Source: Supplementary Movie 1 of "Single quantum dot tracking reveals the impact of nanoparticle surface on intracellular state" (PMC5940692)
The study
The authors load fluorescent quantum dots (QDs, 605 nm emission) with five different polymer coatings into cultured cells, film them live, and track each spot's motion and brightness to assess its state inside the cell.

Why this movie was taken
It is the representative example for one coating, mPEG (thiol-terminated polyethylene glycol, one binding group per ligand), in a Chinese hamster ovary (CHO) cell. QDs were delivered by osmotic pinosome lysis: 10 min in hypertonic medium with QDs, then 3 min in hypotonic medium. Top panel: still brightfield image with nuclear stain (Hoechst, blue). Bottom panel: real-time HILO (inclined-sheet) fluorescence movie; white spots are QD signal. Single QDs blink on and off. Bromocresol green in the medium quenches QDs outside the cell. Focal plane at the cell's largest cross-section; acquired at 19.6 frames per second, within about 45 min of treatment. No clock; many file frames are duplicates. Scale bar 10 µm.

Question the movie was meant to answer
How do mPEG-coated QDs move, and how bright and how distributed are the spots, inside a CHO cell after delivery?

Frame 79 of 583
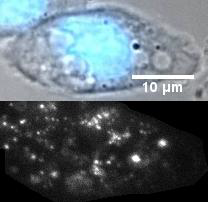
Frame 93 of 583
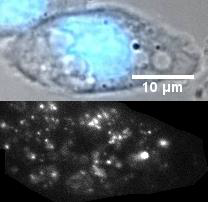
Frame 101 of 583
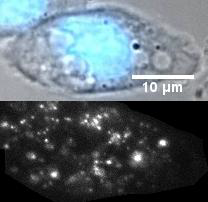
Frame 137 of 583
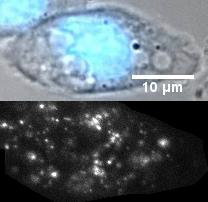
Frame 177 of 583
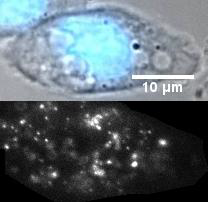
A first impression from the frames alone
Two aggregates share a small lumen without visibly merging, which argues against sticky surfaces. Seen: two separate bodies are in focus together at widely spaced times (frames 67, 177, 549); in frame 217 two small spots lie under 1 µm apart. Inference: assuming a lumen about 3.3 µm wide, particles near 150 nm and diffusion of 3–4 µm²/s, a simple Smoluchowski estimate predicts contact about once a second, so tens of contacts in 30 s. If contacts stuck, the bodies should soon have become one. Their continued separation suggests repulsive or still PEG-covered surfaces inside the vacuole. That fits poorly with simple ligand stripping that leaves aggregates sticky, and suggests they formed earlier or grow only slowly. The particles may be more than two, and their identities are not tracked.

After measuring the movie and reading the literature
Nanoparticle clumps seen apart in one vacuole
In one vacuole of one living cell, at least two glowing quantum-dot bodies jitter about and are still seen apart after about 28 seconds; if they share one space, diffusion says they should have met around a dozen times, so they probably do not stick at every touch, but no meeting was seen and the cause is untested.

No meeting between the bodies was resolved, they were not tracked individually, and the finding rests on 1 vacuole in 1 cell; none of the 5 other movies opened shows a clear equivalent.

Beside the nucleus of a CHO cell loaded with mPEG-coated quantum dots, a round compartment 3.0-3.4 um across is filled by rapidly moving bright signal. The first reader saw two bodies together at separate times and argued that, since they should meet often, they cannot be sticky.

The sighting is real. Frames 67, 177 and 549 each show two compact bodies 1.4-2.5 um apart with a dark gap; frames 175-177 show both in succession. A strict detector finds 25 such frames of 583, 11, 6 and 8 by thirds. Eight simulated one-body movies, blurred by the exposure, gave 0-3; two-body movies gave 11-42. At least two bodies are needed and three are possible. Frame 217 is not split by the detector and is not counted.

Do they meet? If they share one watery lumen, simulated mean first contact is 1.4-2.3 s for D of 4-8 um2/s, hence about a dozen or more meetings. That D is only roughly known, and drag or a thicker lumen would lower the number. Permanent sticking at every contact then looks unlikely.

Several measurements pull the other way. Pair frames drop after the first third. The brighter body favours the lower right (27 of 67) and the dimmer the upper left (29 of 67), as two overlapping vesicles might, though both visit every quadrant. The bright peak rises from 67 to 83, which could mean growth, but clipping at 255 prevents measurement. A one-body model fits the summary statistics only moderately worse.

The chemical cause is untested. mPEG-dots adsorb to membranes, so the bodies may be dot-covered membrane pieces that need not fuse. Protein may re-cover stripped dots; casein reduces clustering. The movie argues against bodies that stick on each touch, not against ligand loss.

The paper reports clustering, not this behaviour, in Figs. 2, 4, 5, Supplementary Figs. 3 and 14 and the passages read; Figs. 1 and 3 were not opened. The nearest opened work follows gold particles clustering during vesicle transport. Brownian bodies that fail to coagulate are ordinary physics, so this is a modest new case. Unclipped volumetric imaging with a membrane dye would decide.

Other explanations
The probabilities overlap, because rivals 2-4 are alternative reasons for not sticking.
1. One body smeared in the exposure: excluded for the set by simulation, possible for frame 217; 2%.
2. Quantum-dot-covered membrane pieces or intraluminal vesicles, which need not fuse whatever the ligand state. For: membrane-bound mPEG-QDs in the paper's text and TEM of A431 cells. Against: no membrane label. About 30%.
3. Stripped dots re-covered by protein or other medium components. For: casein lowers mPEG-QD clustering in CHO cells (Supplementary Fig. 14d), complete medium is used after loading. Against: no casein was used here. About 20%.
4. PEG still in place, or charge repulsion (the first reader's cause): compatible, no direct test; 15-20%.
5. Two overlapping vesicles that cannot exchange bodies. For: opposite-side bias, 27 of 67 against 29 of 67. Against: both bodies visit all quadrants of one round outline. Depth unresolved; about 15%.
6. Turnover, slow growth or reversible sticking. For: pair frames fall after the first third and the bright peak rises 67 to 83. Against: pairs still occur at frame 549. About 15%.

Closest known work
Nearest opened apart from the source: PMC5460036 (selected passages). Same: nanoparticles cluster inside vesicles of living cells. Differs: single gold particles cluster during vesicle transport; the passages read do not resolve separate clusters meeting in one lumen. PMC5940692 (source, passages opened): same movie; reports clustering and membrane adsorption, not encounters. PMC4973667 and PMC6062606: search abstracts only; large macropinocytic vacuoles with virions, and intraluminal vesicle formation. What is left as new is small: in 1 vacuole, resolved bodies in apparently one lumen remain apart for about 28 s. Seven searches returned no direct precedent. Brownian motion in fluid vacuoles and colloids kept from coagulating by coats are established knowledge.

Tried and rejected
Low-threshold peak counts (10-20): they count texture and glow; the other two compartments also give many peaks at threshold 10. First simulation: no light sheet, failed to reproduce intensity fluctuations (sd 2-3 against 12.5). Second simulation: 12 substeps can bead a fast trajectory, giving one-body pair rates up to 0.15 at threshold 40; its pair rates were not used and a check uses 60 substeps. Its score still shows that one body cannot be excluded by the summary statistics alone. Merger by brightness step: undecidable, peaks clip. Exact number of bodies: three fit as well as or better than two. Duplicate frames: none.

